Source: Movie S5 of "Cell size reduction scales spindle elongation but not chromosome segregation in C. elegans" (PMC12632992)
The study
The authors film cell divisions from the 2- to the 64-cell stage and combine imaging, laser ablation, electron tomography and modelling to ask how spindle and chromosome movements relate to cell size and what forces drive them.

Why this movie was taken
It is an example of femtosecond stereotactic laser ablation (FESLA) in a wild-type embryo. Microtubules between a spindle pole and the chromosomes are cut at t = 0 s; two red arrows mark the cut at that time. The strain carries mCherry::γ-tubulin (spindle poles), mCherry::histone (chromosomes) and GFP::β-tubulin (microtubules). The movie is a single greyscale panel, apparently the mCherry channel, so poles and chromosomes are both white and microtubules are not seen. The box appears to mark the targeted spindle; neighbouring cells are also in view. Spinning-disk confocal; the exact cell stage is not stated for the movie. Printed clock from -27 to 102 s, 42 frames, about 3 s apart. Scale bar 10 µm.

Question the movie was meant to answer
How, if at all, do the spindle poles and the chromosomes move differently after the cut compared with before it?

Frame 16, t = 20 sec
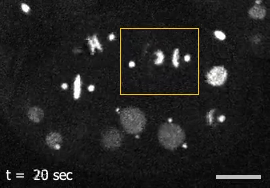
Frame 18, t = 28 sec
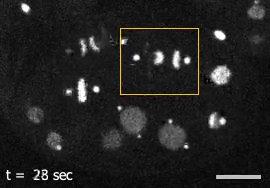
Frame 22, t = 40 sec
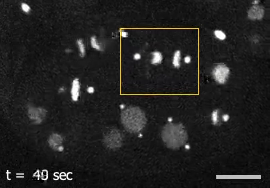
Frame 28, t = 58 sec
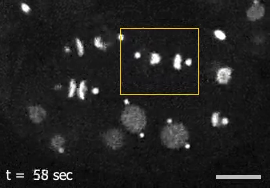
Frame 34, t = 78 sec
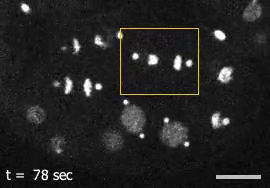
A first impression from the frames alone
Sisters keep separating while their poles hold still or move closer together. Seen: target sisters go from about 3.9 to 4.5 µm while pole separation holds or dips from 11.4 to 11.2 µm. In the second cut spindle sisters gain about 1 µm while poles come closer, from about 13.0 to 12.2 µm. At onset all three spindles moved poles and plates together. Inference: the main driver may change during anaphase, from pole towing to a force that does not need pole spreading, such as midzone pushing or regrown fibres reeling the severed plate in. The cut could be exposing a back-up mechanism that is normally masked.

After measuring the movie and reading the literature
Chromosomes keep parting while a cut pole returns
After a laser cuts the link between one spindle pole and its chromosomes, the two chromosome sets keep moving apart even while the two poles draw back together (clear in one spindle, weaker in a second), which the paper itself plots and makes a main argument.

Not testable here: 3D position, microtubule regrowth and the direct force source. The movie is one 2D channel of one embryo.

The first reader saw correctly. In the boxed spindle (1 of 1 marked cut) the freed pole shoots outward, pole separation climbs from 9.1 to 12.6 µm by 17 s, then falls to 11.1-11.3 µm at 28-40 s. Sister chromosomes keep parting through that retreat, 3.3 µm at 17 s, 4.4 at 40 s, 5.9 at 102 s. Landmarks hold still. A second spindle at top left recoils at 23-28 s without being marked; its sisters then gain 1.1 µm while its poles lose about 0.5 µm, but defocus, the drawn box and codec ghosts make that loss unreliable. A third spindle, without recoil, spreads poles and plates together.

So growth of the pole distance is not needed for sisters to go on separating. The stronger reading, a switch of driver or an unmasked back-up, is untested, and nothing seen requires it.

The paper makes the same point. Fig. 3d shows this spindle, and Fig. 3e plots pole distance rising and falling while sister distance climbs, matching my track. Fig. S3 extends it to 53 listed pole-chromosome cuts. The text credits likely microtubule regrowth for the return and mid-spindle microtubules for the separation. Methods use 3D positions, so tilt is an unlikely cause for the target.

Several measurements go against the simplest form, 'sisters unaffected'. Sister separation stalls just after the cut in both cut spindles, and in the target plate bending does not explain it. Aligned to visible splitting, both cut spindles lag the third by about 0.7 µm. That comparison rests on three cells and a third spindle whose clock also skips at 61-66 s. Later, it is chiefly the severed plate that moves, toward its returned pole, so reeling-in by regrown fibres remains possible. Table S6 lists lower sister rates after such cuts at the 16-cell and later stages, with overlapping spreads. Cutting the midzone speeds separation, as it speeds poleward movement in zygotes (PMC12621997), so poles can tow plates once the midzone is broken, and a pure midzone push is not isolated.

Verdict: a real observation, already plotted and explained by the authors. What is left is a small caveat, that the pole link may contribute part of the early separation.

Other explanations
(1) Regrown fibres reel in the severed plate: for, cut-side pole-plate distance falls 6.8 to 4.4 µm in 14-40 s, the plate moves poleward, and CC picks up after the stall; against, in uncut controls pole-plate distance is nearly constant while sisters part (Fig. S3d(i)). 25% as main driver of the late separation; not separable without the microtubule channel. 
(2) Tilt fakes the PP dip: against, Methods use 3D positions and Fig. 3e shows the same dip: under 5% for the target; for, a defocused pole in the second spindle: about 30% for its dip. I could not do the 3D test myself. 
(3) Driver switch or masked back-up: needs a timed second cut, which neither movie nor paper has; nothing seen requires it. About 10%. 
(4) Drift or codec artefact: excluded for the target, not for the size of the second dip.

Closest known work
PMC12632992 (source, opened): same spindle, same plot, same explanation; nothing of the main observation is left as new. PMC13448692 (published version, opened): same text. PMC12621997 (opened in passages): C. elegans zygotes have anaphase A, growing over early divisions, and midzone ablation speeds poleward chromosome movement; different cut and stage. PMC5684144 and PMC6066604 (search abstracts only): oocyte microtubule pushing; crane-fly chromosomes moving after their fibres are cut. The authors' one-cell ablation paper (their ref. 12) was not opened.

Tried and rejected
Stage drift. Frozen frames: none for the target; ghosting in the second spindle. Frames 33-34 of the second spindle gave merged objects and were discarded. Plate bending as the cause of the stall: tested and not supported in the target. My earlier statement that cut and third-spindle sister curves closely match was tested and withdrawn: cut spindles lag. Nearby uncut movies not measured.

